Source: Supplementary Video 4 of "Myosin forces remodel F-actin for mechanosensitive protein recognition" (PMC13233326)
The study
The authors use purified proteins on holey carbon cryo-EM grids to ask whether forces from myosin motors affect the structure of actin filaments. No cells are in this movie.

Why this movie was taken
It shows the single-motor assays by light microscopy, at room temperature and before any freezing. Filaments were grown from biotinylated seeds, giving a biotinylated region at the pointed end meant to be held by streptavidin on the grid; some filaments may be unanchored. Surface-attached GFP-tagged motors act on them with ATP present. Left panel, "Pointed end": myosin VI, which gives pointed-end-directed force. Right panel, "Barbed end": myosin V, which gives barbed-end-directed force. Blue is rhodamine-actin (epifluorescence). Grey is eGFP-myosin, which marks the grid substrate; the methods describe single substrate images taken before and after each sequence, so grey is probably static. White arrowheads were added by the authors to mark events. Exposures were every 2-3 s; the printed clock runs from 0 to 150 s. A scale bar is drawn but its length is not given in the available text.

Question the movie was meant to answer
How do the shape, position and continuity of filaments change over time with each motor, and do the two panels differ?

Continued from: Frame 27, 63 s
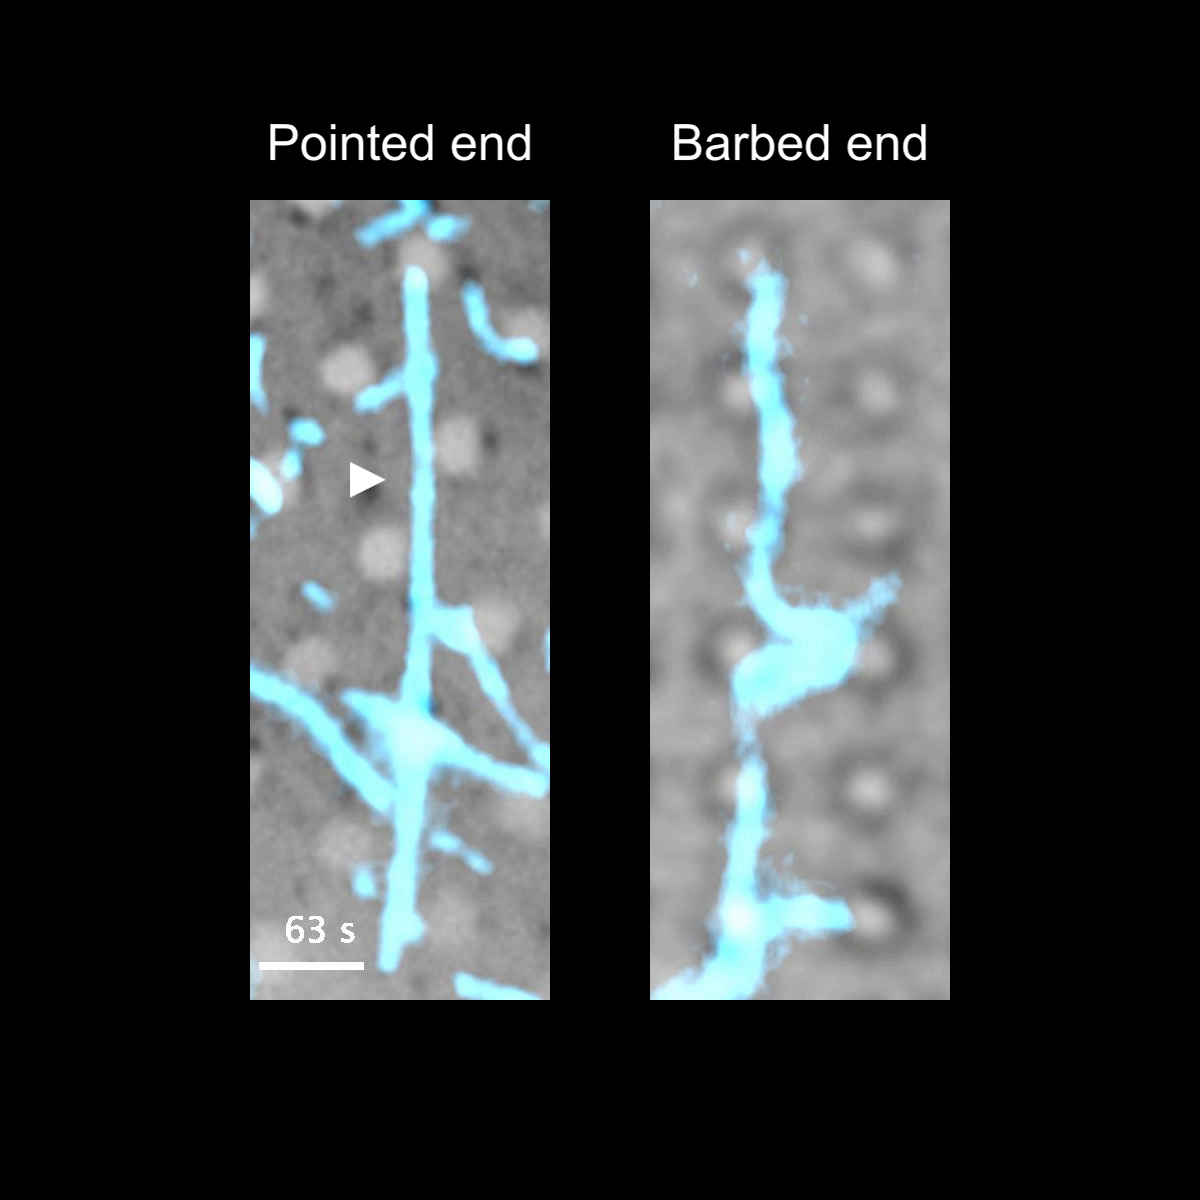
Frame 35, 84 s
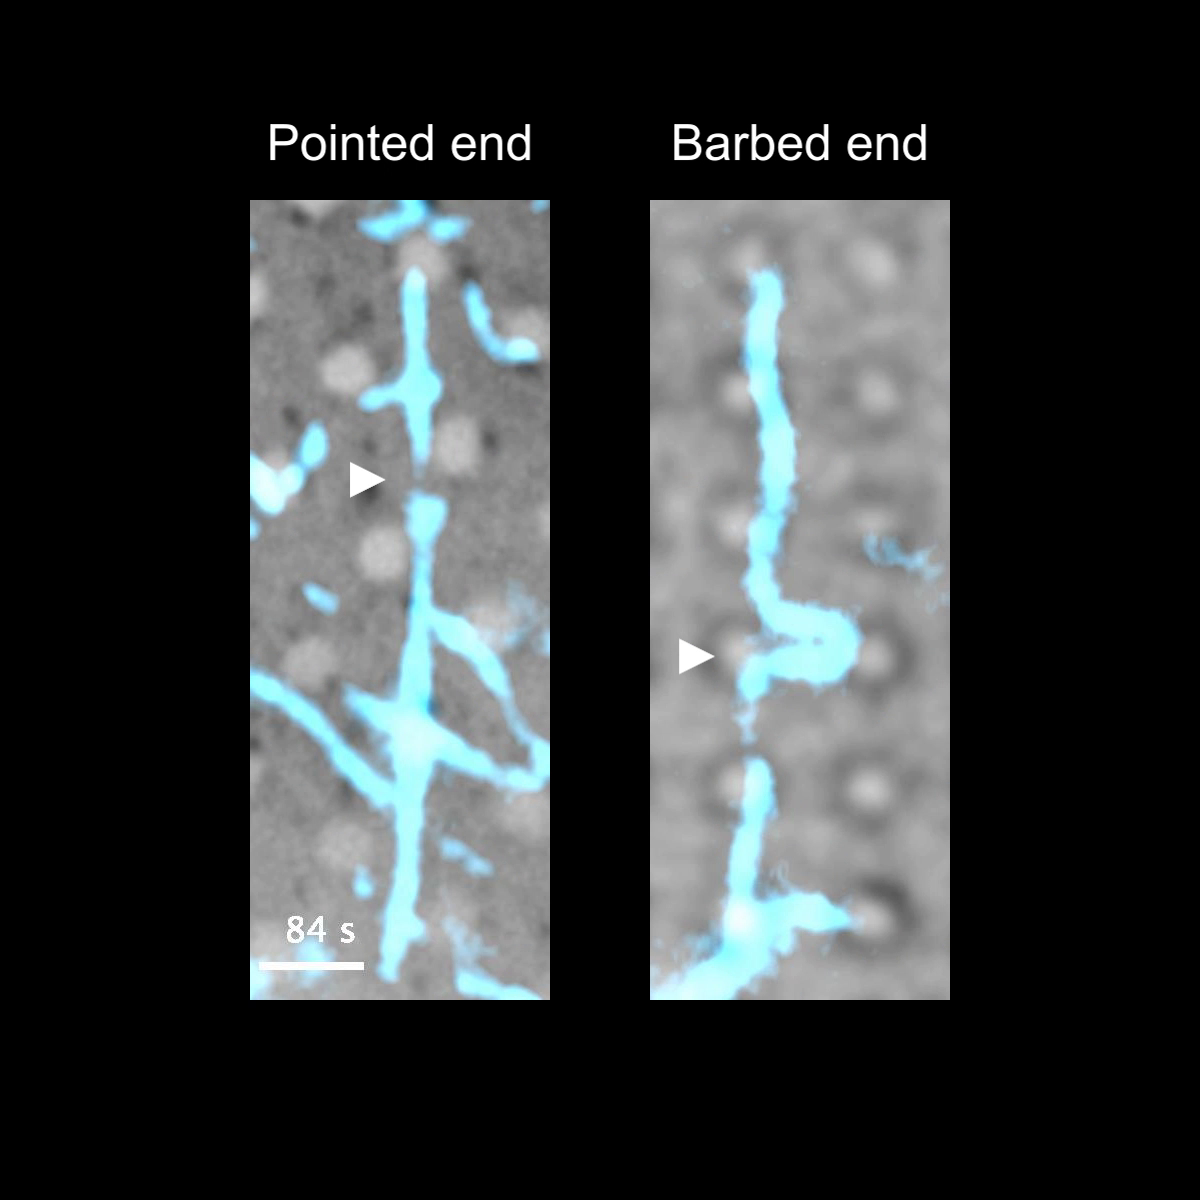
The myosin VI filament now breaks while still straight, which favours failure under tension over failure at a bend. Its signal thins just above the arrowhead at 81 s, and by 84 s a clear gap separates two pieces. The upper piece stays in place while the lower piece's far tip sits slightly further forward, near the blur limit but in the direction expected if motors pull it from a pointed-end anchor. The lower piece's cut end looks thickened, perhaps because it is loose and fluctuating. A blurred, mobile filament sweeps over the far tip between 75 and 81 s, so extra load from it just before the break cannot be excluded. Photodamage, or two overlapped filaments sliding apart, could also give a gap.

The myosin V filament keeps its hairpin, whose base the authors mark from 75 s. Its mobile neighbour crosses the fold and drifts off by 84 s, leaving two cleanly resolved arms, which confirms that the neighbour contributed to the earlier mass. The weak link below again shows a narrow gap at 84 s, as it did at 48-51 s before the bridge returned, so this lapse alone is not evidence of severing.

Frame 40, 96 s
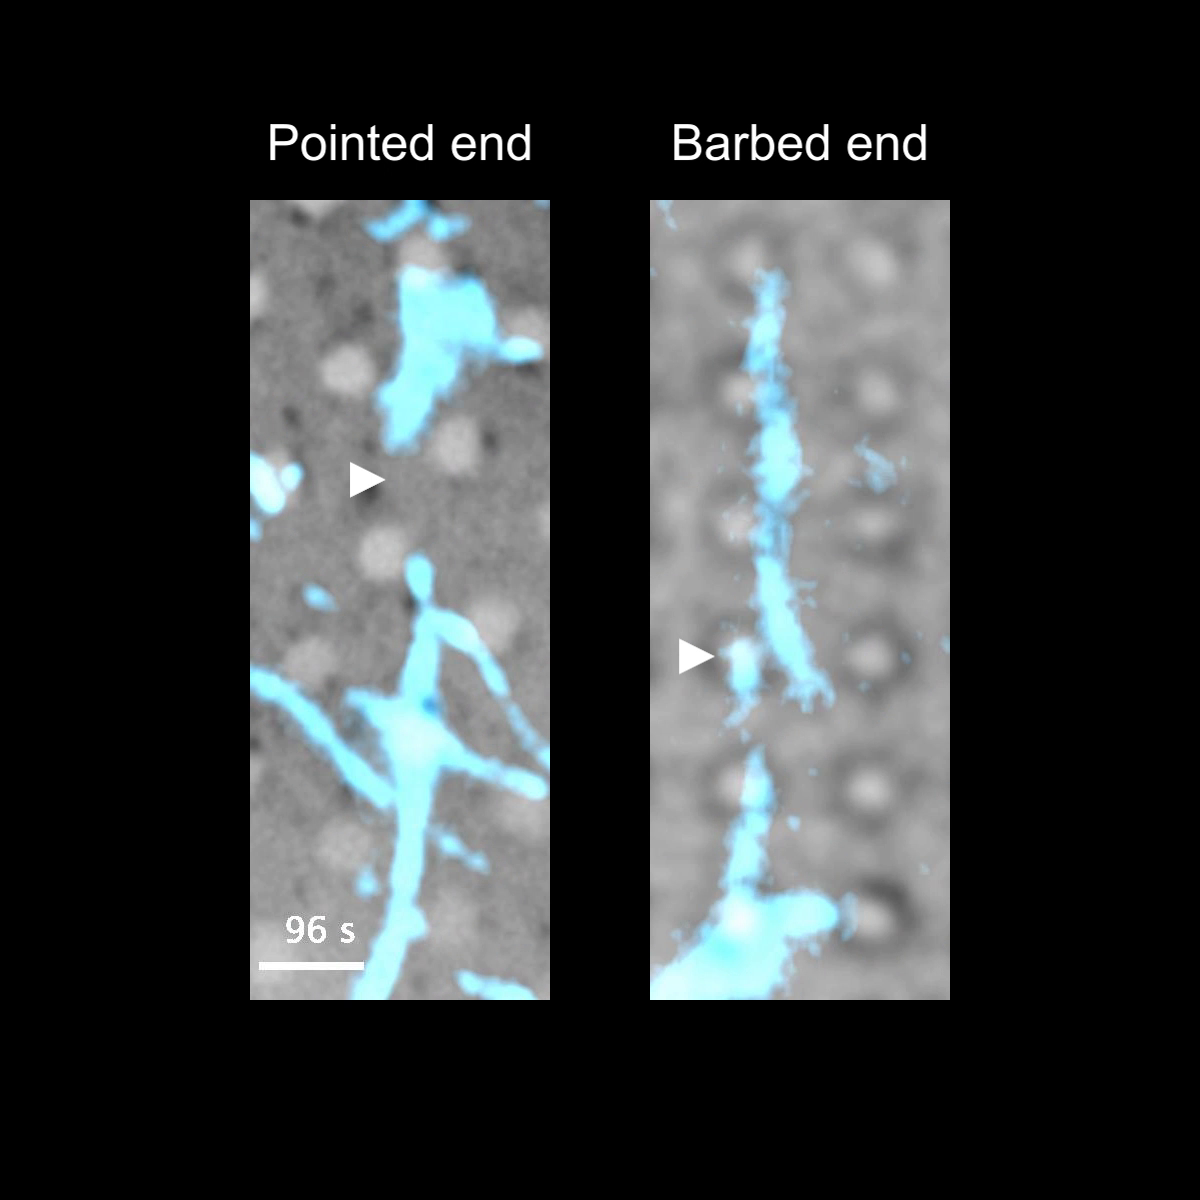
The myosin VI filament's lower piece now glides away from the break, so the cut is real and motors still act on it. Its new end retreats at a constant pace from 84 to 96 s, covering about 0.6 scale-bar lengths, as its far tip advances beyond view. It slides past side filaments that stay in place, including the short spur near its former tip, which is therefore a separate filament held on the surface. A constant pace fits motor transport better than elastic recoil, which would be quick and then fade; the filament had been stalled before the cut, so the lost connection was probably what held it. The upper piece keeps its upper end fixed while its freed end swings and finally blurs into a broad mass, probably through fluctuation on its tether. Together these support tension between an upper, pointed-end anchor and motors pulling barbed end first.

The myosin V hairpin survives until 93 s, then is gone by 96 s: the upper strand straightens and points past the fold, leaving a short stub beside the arrowhead. The strand is slightly longer than the hairpin's upper arm was, so the filament probably ruptured just past the apex, on the lower arm, and released its bending energy. The whole panel is dimmer, so the exact site remains uncertain. The link below regains its bridge at 87 and 93 s and drops out again in the dim frame.

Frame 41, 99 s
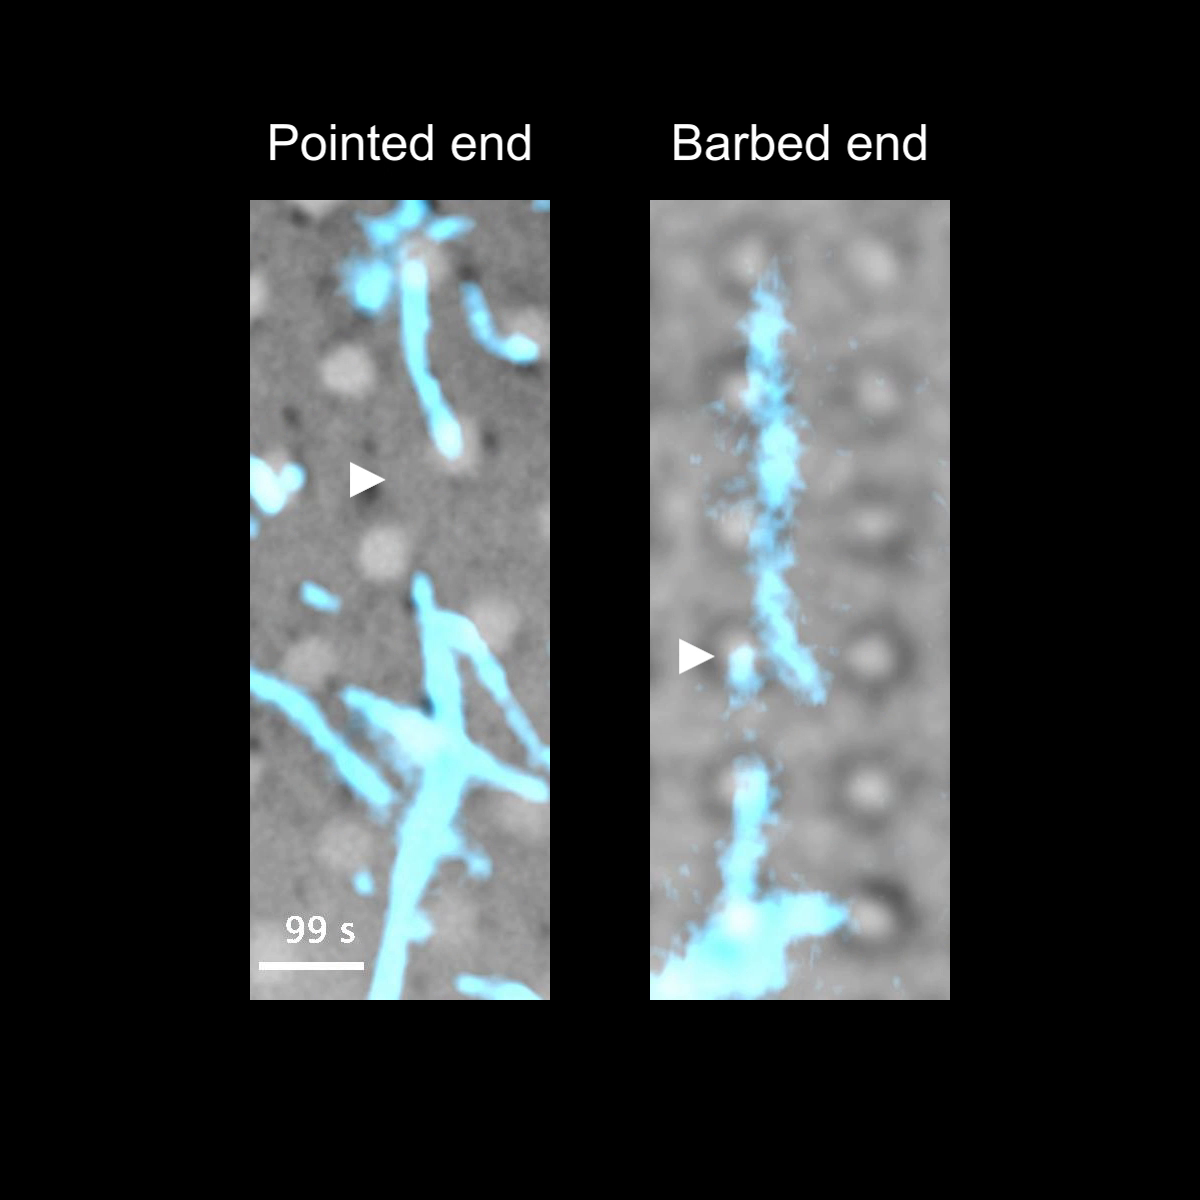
The upper piece of the cut myosin VI filament now behaves like a tethered polymer without tension. The broad mass at 96 s resolves into one slender, gently curved filament whose upper end keeps its place, while its freed end has swung to the other side. That pivoting strengthens the case for an upper anchor. The short filament that had been attached to its side since about 39 s is gone, and a blurred clump hovers beside its upper end. The mass was therefore probably not one fluctuating piece, as I suggested, but that piece blurred together with its side filament as it let go. The bent filament alongside has been in place throughout. The lower piece's cut end retreats by another step at the same pace, continuing the motor-driven glide, and its middle shifts sideways while the tips of crossing filaments hold still, as expected for a piece no longer pulled straight against the anchor.

The myosin V hairpin does not re-form: the upper strand still points past the stub, supporting lasting rupture near the bend. The gap between stub and lower segment also persists and looks slightly wider, although the dim, noisy signal could hide a thin bridge.

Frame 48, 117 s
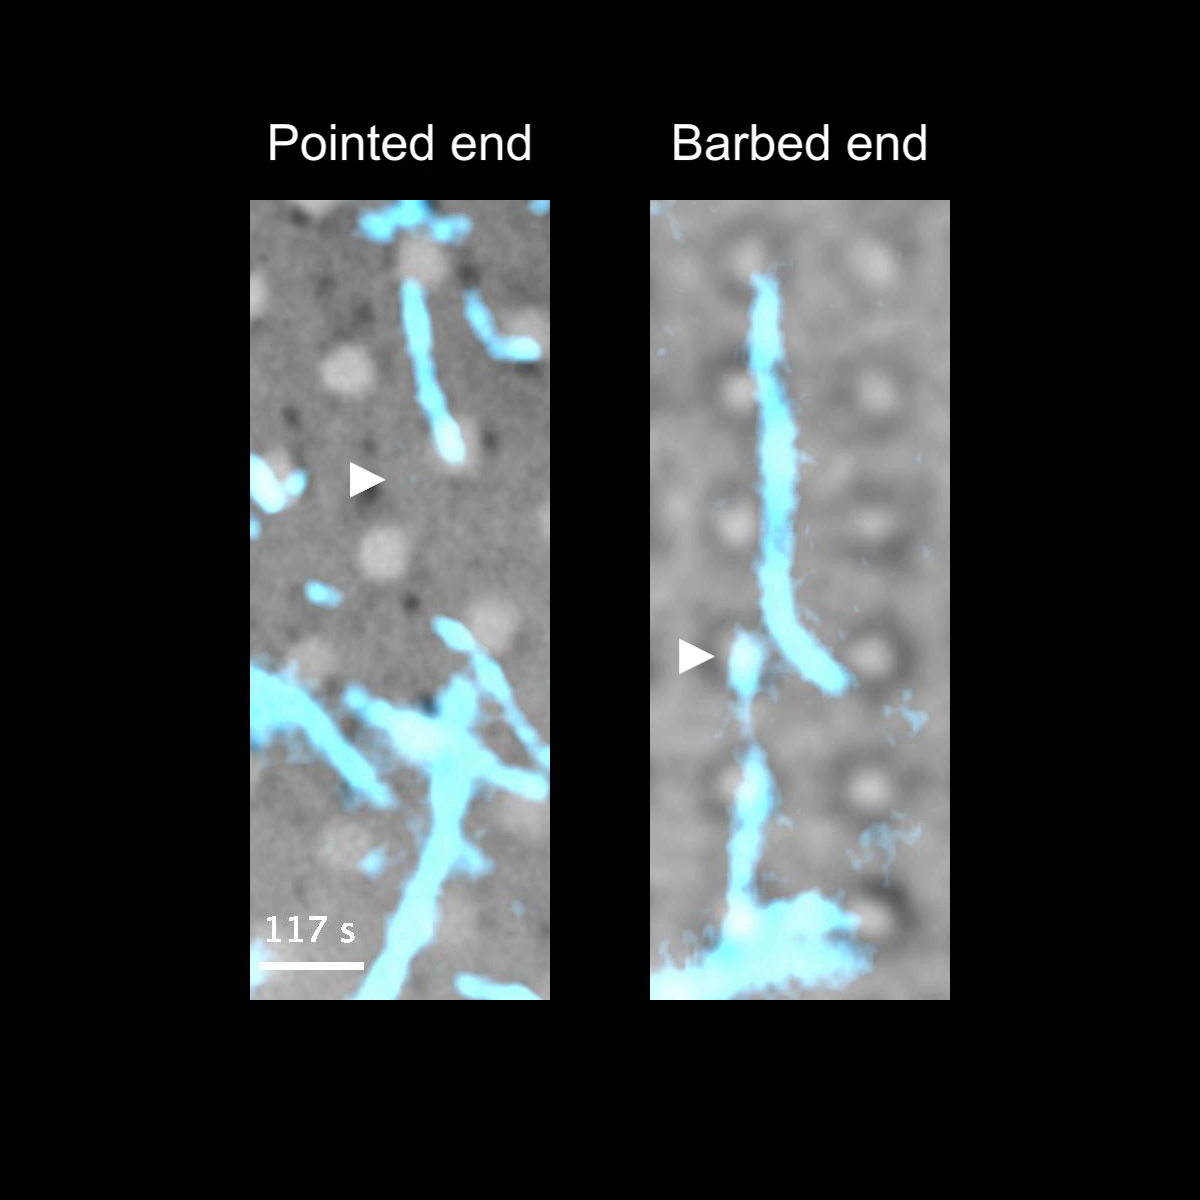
The cut myosin VI filament's lower piece keeps gliding, now as a loose cargo. Its cut end becomes level with the top of the side filament at about 105 s, where the two overlap, and has emerged well below it by 111 s, while that neighbour stays in place. By 117 s the end lies about where the pace since the break would put it, so there is no need for a grip or stall in between; whether it moved evenly while hidden cannot be told. The shaft kinks at 102 s, straightens and then swings sideways, as expected when motors hold a filament with no opposing anchor. The upper piece stops swinging and straightens, so its freed end has probably re-adhered. Its upper end sits slightly lower, so the anchor may not be rigid.

The myosin V upper strand stays unfolded as its signal recovers, so the hairpin's loss was not dimming. At 102 s it briefly continues into a long tail, either its own loose end or a passing filament, and after 111 s its tip bends outward, perhaps under motor push. A faint bridge again joins stub and lower segment, weakening my reading of a persistent gap there.

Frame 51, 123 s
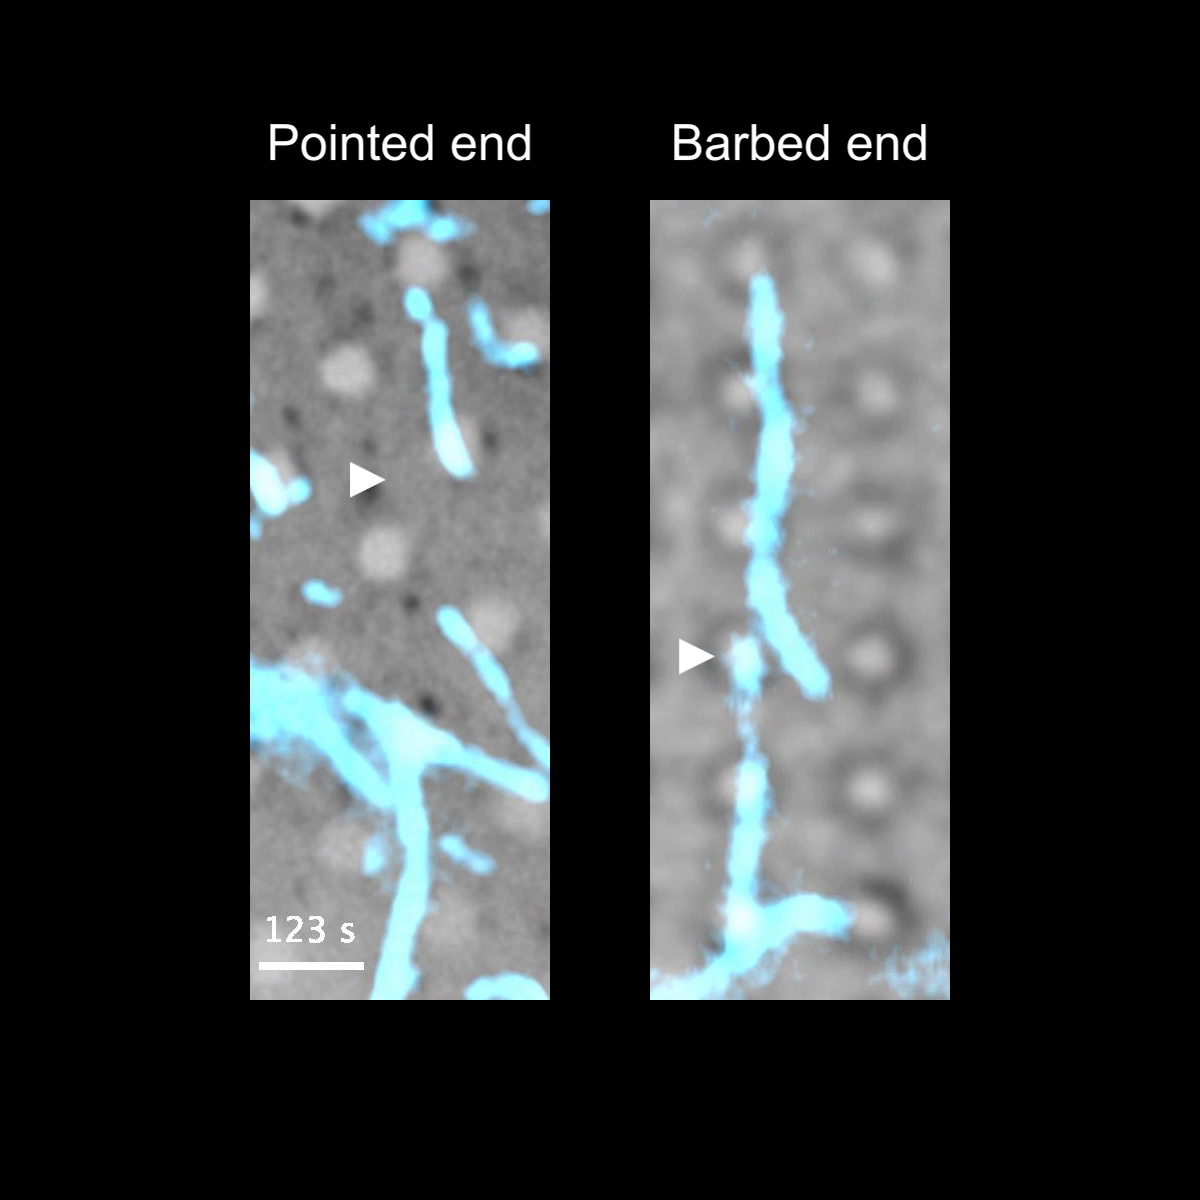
The cut myosin VI filament's lower piece continues to be carried along as a loose load. Its cut end projects past the crossing filament at 117 s but has drawn back to that crossing by 120 s, and by 123 s its shaft has swung sideways. A short filament that looked like a side branch stays behind, so it was only touching. The upper piece may be loaded again: its free end creeps toward the old break, while a constriction near its upper end becomes a narrow gap beside a small end fragment by 123 s. Motors gripping the re-adhered piece and pulling it from its anchor would explain this, but slight defocus could mimic a second cut.

The myosin V upper strand keeps its far end fixed while its tip swings back toward the stub, so the outward bend was not a steady push. The faint link below the stub persists. At the base, the broad mass resolves into a distinct side filament, so mobile neighbouring actin probably caused much of that blur.

